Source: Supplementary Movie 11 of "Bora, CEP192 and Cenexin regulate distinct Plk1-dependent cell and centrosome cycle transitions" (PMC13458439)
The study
The authors deplete proteins that help activate Plk1 (Bora, Cep192 and Cenexin), singly or together, in cultured human hTERT-RPE1 cells, and test what each does for Plk1 activity and for the cell and centrosome cycles.

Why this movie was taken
It belongs to a set of live recordings used to time cell-cycle phases after different siRNA treatments. Here the cells were treated with siRNA against Bora, and the clip concerns S phase. Cells express endogenously tagged mRuby-PCNA (red, nuclear); PCNA spots mark active replication forks, and the nuclear PCNA pattern was used to stage cells. Cells were also incubated with SiR-tubulin (microtubules) and SPY505-DNA (DNA); the text does not say which dye, if either, is the green signal. Single panel, widefield 60x imaging in z-slices 1 µm apart, one time point every 10 min; the printed clock (read as h:min) runs from 00:00 to 06:50. Scale bar 5 µm.

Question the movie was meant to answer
How does the PCNA signal in the nucleus change over time in cells depleted of Bora, and how long does S phase last?

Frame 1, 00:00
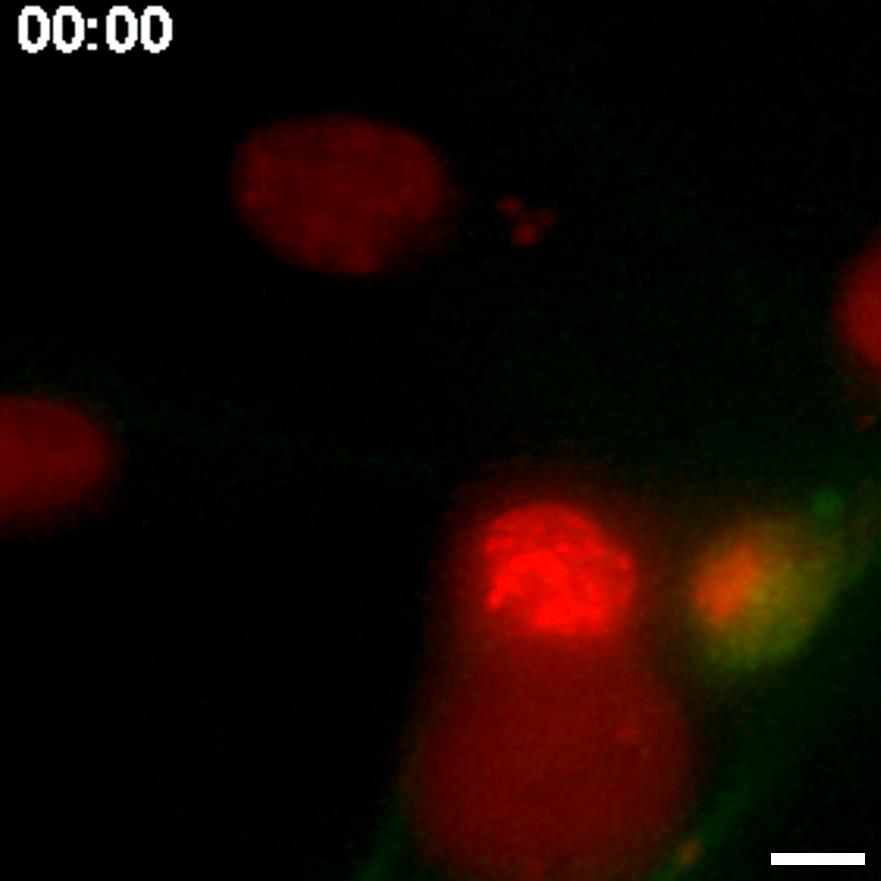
PCNA is the sliding clamp that holds DNA polymerase on its template. During S phase it gathers into spots wherever replication forks cluster, which in other human cells are many and fine early, then fewer and larger around late-replicating heterochromatin. The spots dissolve in G2, so endogenous mRuby-PCNA can mark both ends of S phase. Bora helps Aurora A activate Plk1, mainly in G2 before mitotic entry. Depleting it tests whether S phase itself also depends on this route, or whether only later steps do.

These RPE1 cells are not in step. The upper oval nucleus carries modest, finely mottled PCNA without large foci, compatible with G1, early S or G2; one frame cannot separate these. The nucleus at the left edge looks smoother, giving no clear sign of replication.

The brightest PCNA sits in a compact body about 8 µm across, in coarse, merging patches. That could be late-S replication clusters, but its small size and intensity also fit condensed chromatin in a sick cell. It abuts a larger, rounded body with diffuse PCNA, perhaps a large nucleus or a rounded cell. A neighbour carries both signals, but the second dye's identity is unstated. The order of PCNA patterns should decide between these readings.

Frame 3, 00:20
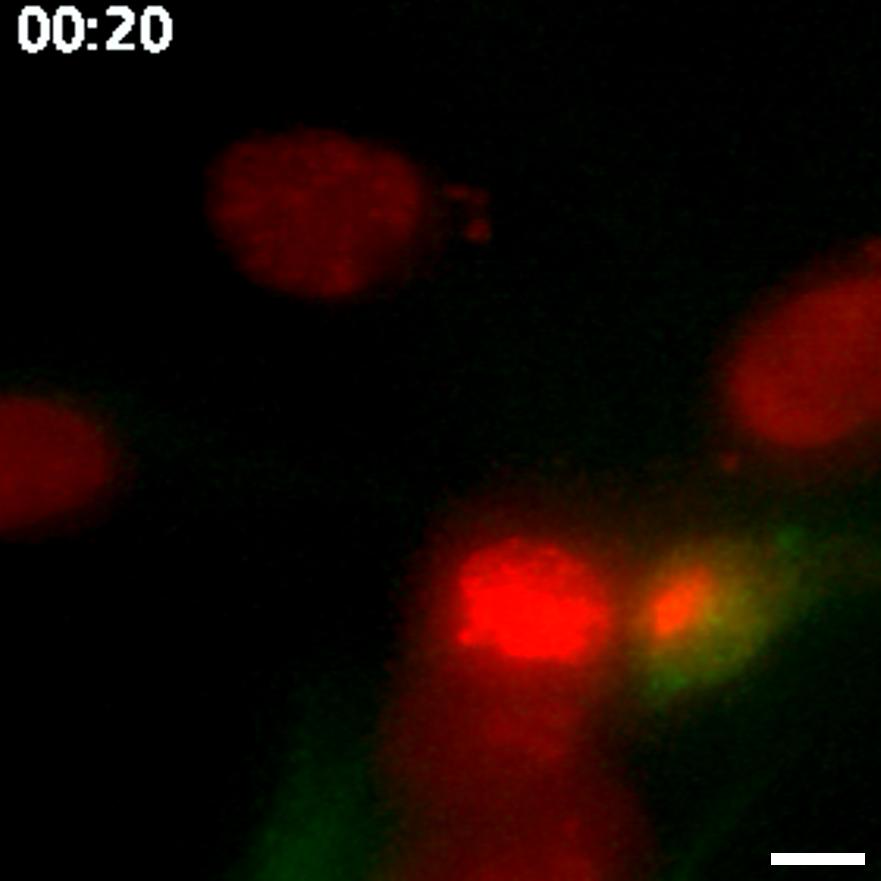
The large rounded cell beside the bright compact body is most likely finishing mitosis. At 00:00 its PCNA fills an even disc about 14 µm across, as expected when the nuclear envelope is down and PCNA spreads through the whole cell. By 00:20 two brighter regions appear inside it, one beside the compact body and one on the far side, and a notch forms in the outline between them. Probably two daughter nuclei are re-forming and importing PCNA again. No spindle stands out in the second signal, so two overlapping cells remain possible.

The upper nucleus shifts and turns slightly but keeps its fine PCNA mottling. Early S remains possible, though no distinct fork clusters have emerged. A nucleus cut off by the right edge moves about 6 µm into view, smooth and without foci, fitting G1 or G2. Small PCNA-channel specks stay near both nuclei but outside them, so they cannot be fork clusters and are perhaps lysosomes.

In the compact body, the patches fuse into a nearly solid mass. Late-S foci would be expected to stay separated by dimmer nucleoplasm, so this favours collapsed chromatin in a sick or dying cell, although signal saturation may hide detail.

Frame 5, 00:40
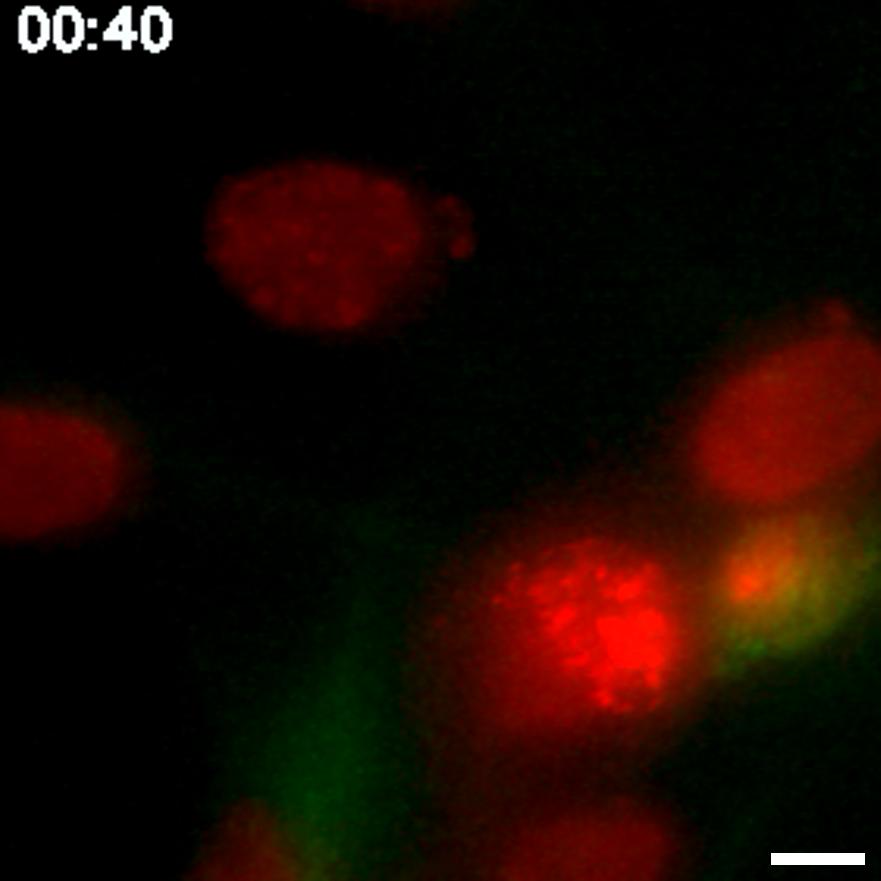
The rounded cell now looks divided. PCNA in the zone between its two brighter regions has fallen to about half since 00:00, and a separate smooth nucleus stands on the far side of that gap, while the other region lies under the bright granular body. This strengthens the reading of daughter nuclei taking PCNA back in after mitosis.

The bright body loosens instead of staying condensed. Its nearly solid mass breaks, starting on one side, into many grains around a smaller dense patch, while it shifts by several micrometres. Chromatin collapsing in a dying cell should not reopen this way, so my pyknosis reading is weakened. Late-S fork clusters fit poorly too, because they are tied to chromatin and usually keep their arrangement over tens of minutes. The grains may instead be vesicles, perhaps lysosomes holding mRuby or autofluorescent debris, in a rounded or sick cell, although rotation or a focus change could also separate them.

The upper nucleus now shows a few discrete PCNA dots, mostly toward its lower side, above the fine mottling. These could be fork clusters in S phase, but sharper focus could also reveal them, so they must persist and multiply to count. The nucleus entering from the right remains smooth, still compatible with G1 or G2.

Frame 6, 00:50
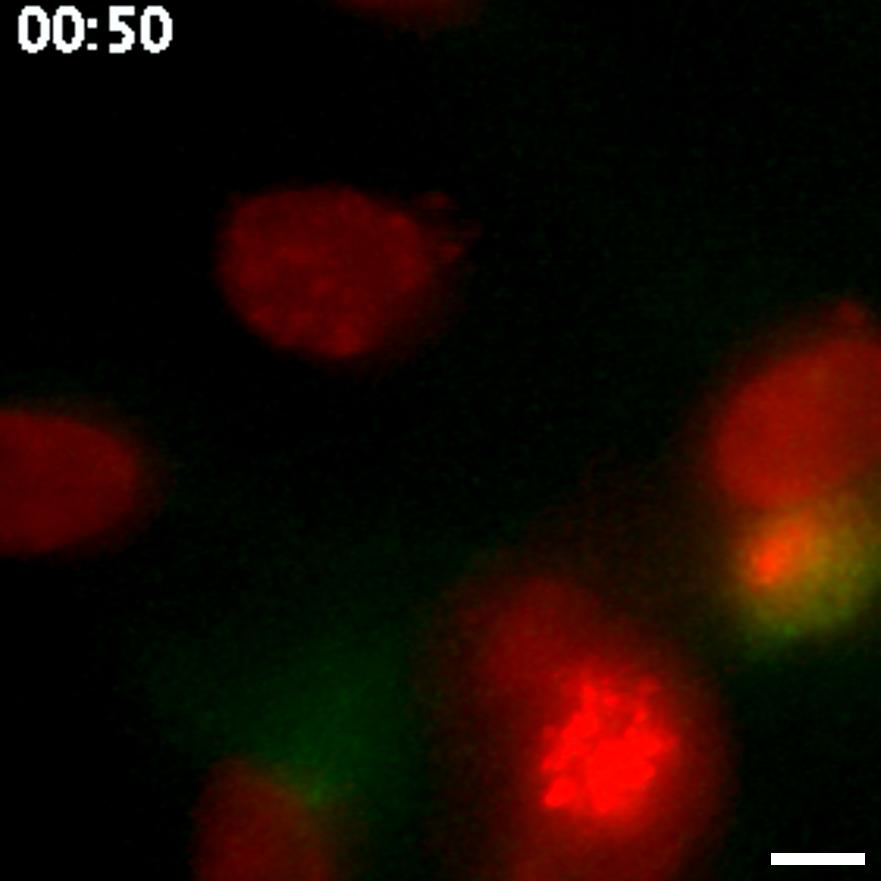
The granular bright mass behaves like mobile cytoplasmic material rather than replicating chromatin. In 10 minutes it travels roughly 7 µm and draws its scattered grains back into a tighter, lumpy cluster. As it moves off, it uncovers a diffuse PCNA-positive nucleus, probably one daughter of the cell that has just divided, which stays near its earlier position. Fork clusters are anchored to chromatin and would have to move with their nucleus, so I would now drop the late-S reading. Vesicles gathered by microtubule motors, such as lysosomes, could spread and regroup this fast. A loosely attached, rounded or dying cell rolling over its neighbours remains possible.

The upper nucleus drifts about 1 µm and keeps its mottled PCNA, with a brighter patch at its lower edge. Its dots are less distinct than before and have not multiplied, so S-phase entry is still unproven. The specks beside it change from a compact cluster to scattered points, again fitting mobile vesicles. The left and right nuclei remain smooth, with no sign of replication foci.

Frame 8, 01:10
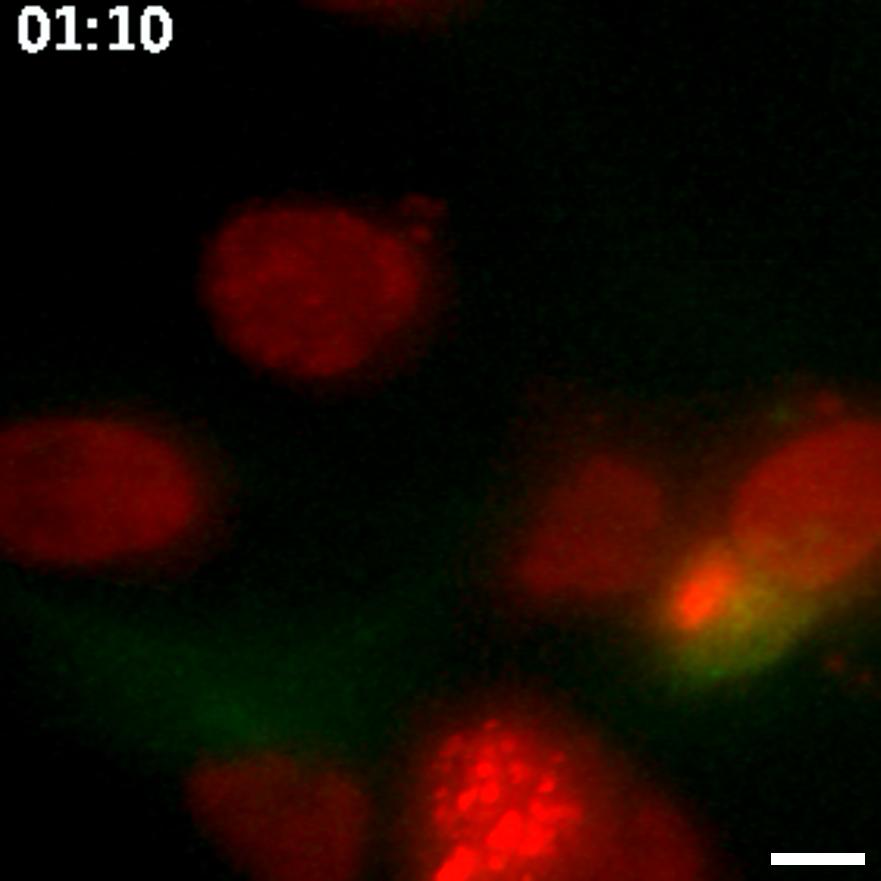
The migrating cells separate the two structures that overlapped before. The diffuse PCNA nucleus moves about 6 µm away from the granular mass, which travels a similar distance the opposite way until dark space lies between them. They therefore probably belong to different cells. The nucleus is smooth, without foci, and small, a little over half the area of the left nucleus, which fits a newly formed G1 daughter. The mass loosens again into distinct rounded grains, with a fainter PCNA haze beside it that could be its own nucleus or the second daughter. This supports a vesicle-filled cytoplasm, perhaps lysosomes, rather than replicating chromatin.

The compact body carrying both signals keeps beside the right-hand nucleus as both move about 4 µm, so it may be perinuclear material or debris held by that cell.

In the upper nucleus, PCNA dots sharpen at 01:00, some along the rim, then soften by 01:10. Such flicker fits focus change at least as well as fork clustering, so S-phase entry remains unproven. The left nucleus moves further into view, still without foci.

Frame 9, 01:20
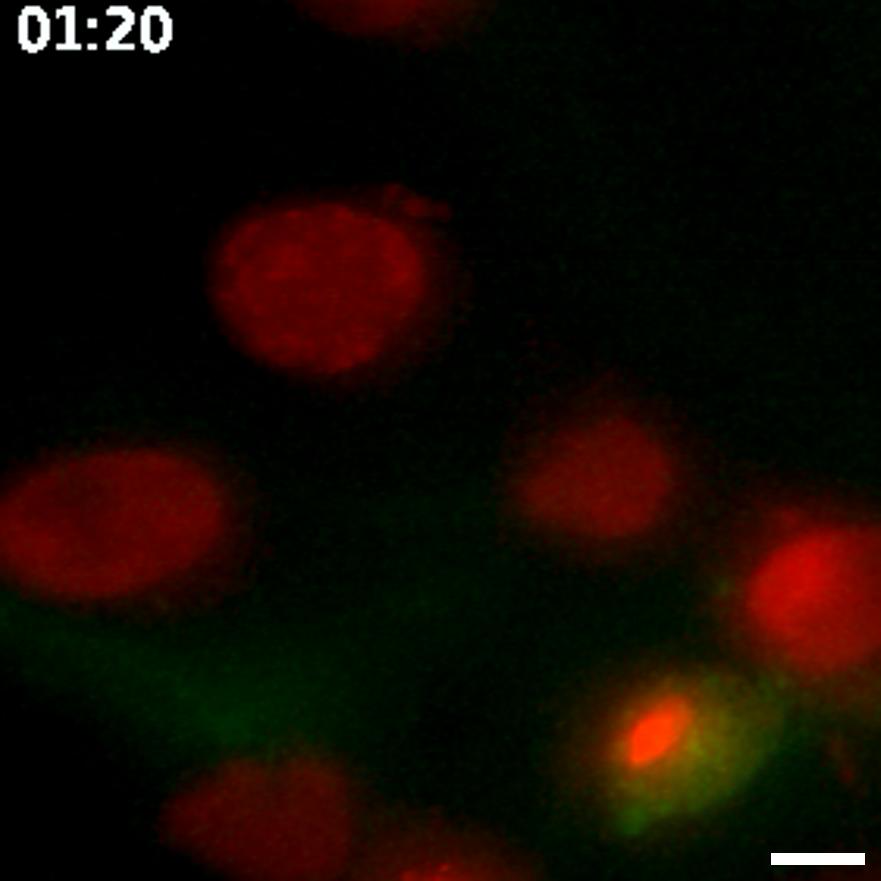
The upper nucleus is loading more PCNA even before clear foci form. Its PCNA level has risen by roughly a quarter since 00:00, while the left nucleus has stayed level over the past 20 minutes. In other RPE1 cells endogenous mRuby-PCNA starts to climb around S-phase entry (PMC5464964), so early S becomes more plausible. It has brighter patches near its rim but no multiplying foci, so no S-phase boundary can be timed yet.

The compact body behaves like a separate, loosely attached object. It moves about 8 µm and leaves dark space between itself and the right-hand nucleus, which shifts about 5 µm, so my idea that this cell held it as perinuclear material is weakened. Its dense core, roughly 4 µm long and solid, sits to one side of a hazy body carrying both signals. That fits a small dying cell or apoptotic fragment with collapsed chromatin, though the movie does not prove death.

The granular mass and its PCNA haze leave together past the lower edge, supporting one motile or loosely attached cell.

The right-hand nucleus brightens without gaining foci; 10 minutes is short for much new PCNA, so rounding or a focus change is likelier. The left nucleus shows a darker area, perhaps a nucleolus, within even PCNA.

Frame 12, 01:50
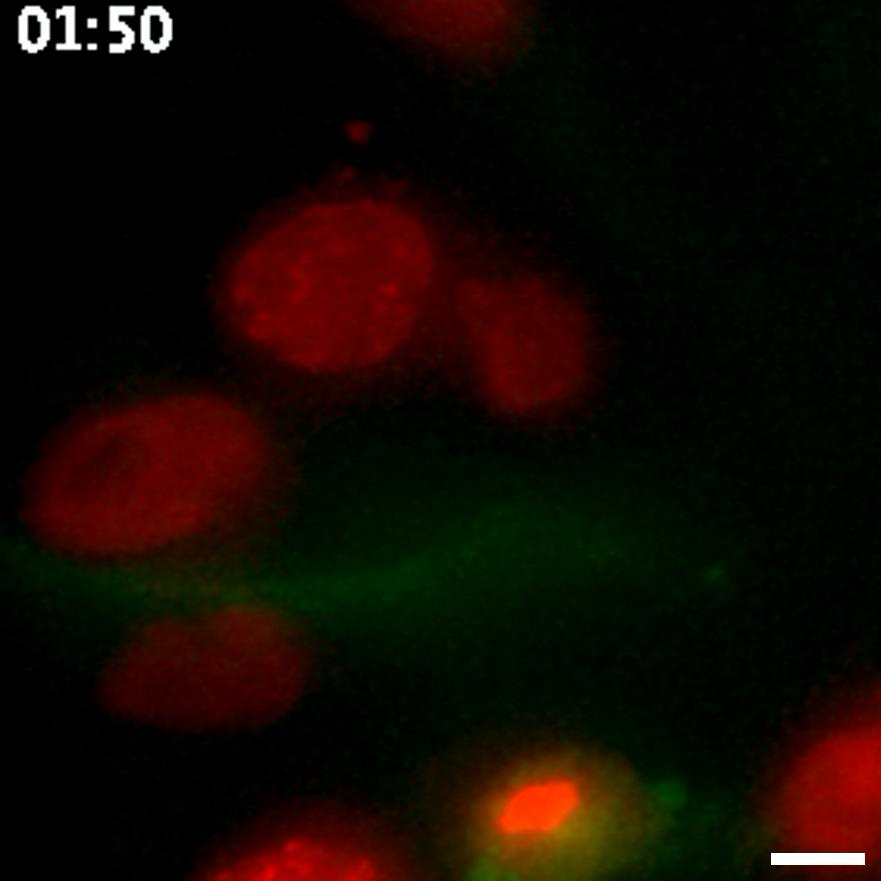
The upper nucleus now gives its best evidence so far for replication. Its PCNA resolves into a dozen or more small dots spread through the interior as well as along the rim, as expected if forks are clustering in S phase. The dots were fewer at 01:30 and blurred at 01:40, so focus still matters and they need to persist.

A bright body re-enters from below, probably the granular mass that left earlier. Its bright grains now lie within a rounded, PCNA-rich outline, which reopens the late-S reading I had dropped, though vesicles over a nucleus remain possible.

The compact body travels about 7 µm with its core still solid, fitting a dying cell or fragment. Smooth nuclei also migrate; one elongates as it nears the upper nucleus, without gaining foci. The second dye forms a long band that runs between nuclei and leaves them unlabelled, so it is more likely SiR-tubulin than a DNA stain.

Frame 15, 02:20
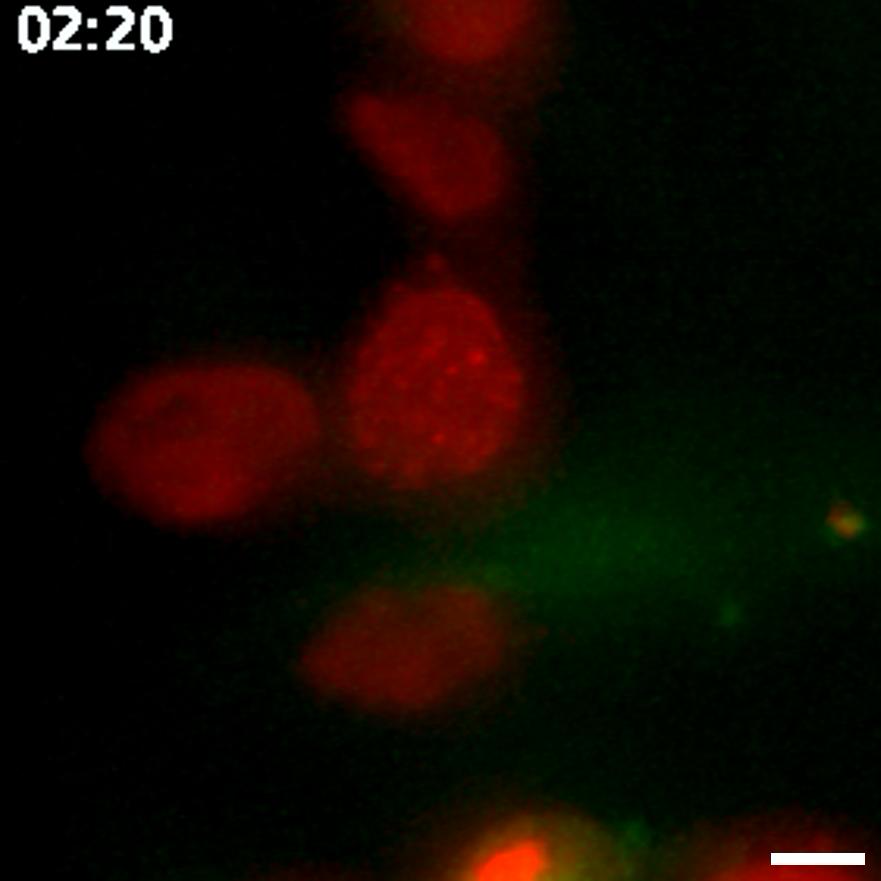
The upper nucleus is now most likely in S phase. Its PCNA dots stay visible from 01:50 through 02:20, meeting the persistence test I set earlier, while the nucleus travels about 8 µm and becomes more rounded. Foci that ride along with a moving nucleus are what chromatin-bound fork clusters should do. A few now stand out more strongly among many fine ones, fitting early to mid S, although focus may contribute. The start cannot be timed exactly, because the earlier dots flickered.

The neighbouring nucleus slides past, overlapping it at 02:00 and ending on its far side about 11 µm from where it began, drawn out to a point. Probably the cytoskeleton is deforming it as its cell squeezes by. It stays smooth, like the left and lower nuclei, so Bora siRNA has not put these cells into one shared phase.

The granular mass leaves before its reopened late-S reading can be tested.

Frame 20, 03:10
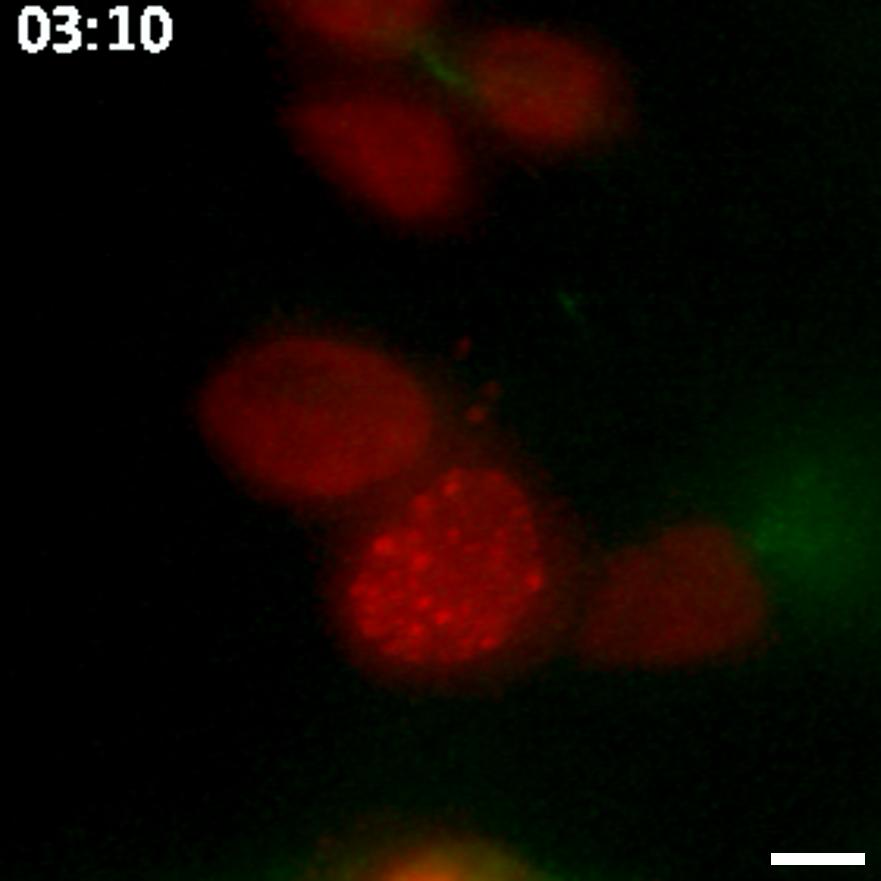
A neighbouring cell enters mitosis and divides at the top edge. At 02:20 its PCNA is still held in a smooth nucleus. At 02:30 PCNA has spread through the cell, so the nuclear envelope has broken down, and the second signal suddenly forms a bright two-lobed spindle about 8 µm wide. By 03:00 PCNA is back in two separate nuclei joined by a thin bar of the second signal, and by 03:10 the bar is about 5 µm long. This identifies the signal as SiR-tubulin and the bar as a midbody bridge between new G1 sisters. Mitosis thus runs from envelope breakdown to re-formed nuclei within about 40 minutes, although part of the cell lies outside the field. This cell therefore entered and completed mitosis after Bora siRNA, though its knockdown is not shown.

The replicating nucleus is advancing through S phase. Over 50 minutes its fine PCNA dots give way to larger, brighter foci, in the interior and along the rim, while it travels about 10 µm. Probably forks are now firing together in bigger domains, fitting a move toward mid S. The adjacent nucleus stays smooth, so a general focus change is unlikely to explain the foci. S phase has lasted at least 80 minutes since 01:50. The lower nucleus migrates about 14 µm without gaining foci.

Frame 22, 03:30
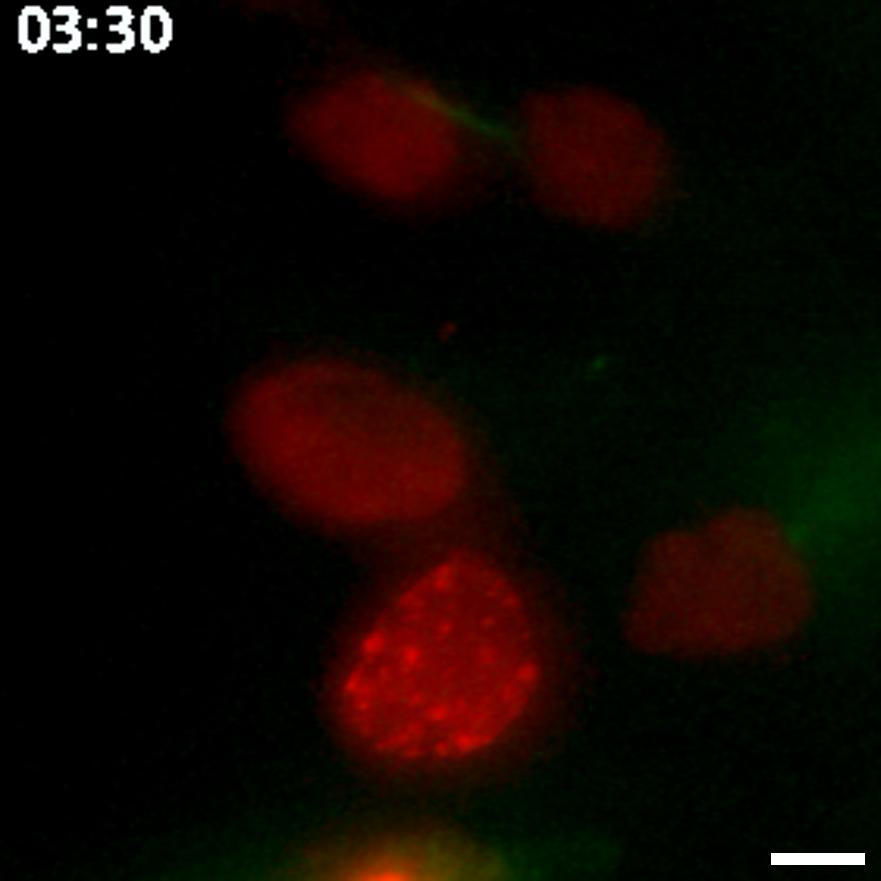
The replicating nucleus probably shifts further into mid S, with active forks increasingly concentrated at its periphery. Large PCNA foci now crowd the rim, some merging along the lower edge, while the interior thins. In other human cells, chromatin near the nuclear envelope and nucleoli typically replicates around this stage. Several bright foci keep their relative positions as the nucleus moves about 5 µm, as expected for chromatin-bound replication domains. Because the nucleus also becomes teardrop-shaped, deformation may contribute to the rim pattern. Visible replication has lasted at least 100 minutes, with no sign of its end.

The surrounding nuclei stay smooth. The right-hand one gains a notch, probably from cytoskeletal pressure as its cell moves.

The sisters from the division crawl apart. One nucleus leaves past the top edge while the other moves about 4.5 µm away, and the SiR-tubulin bridge between them stretches from about 5 to 8 µm, still pointing at both. They are therefore probably still connected. The bridge now passes over a smooth nucleus that was already there before the division, so that nucleus is a bystander and not a sister.

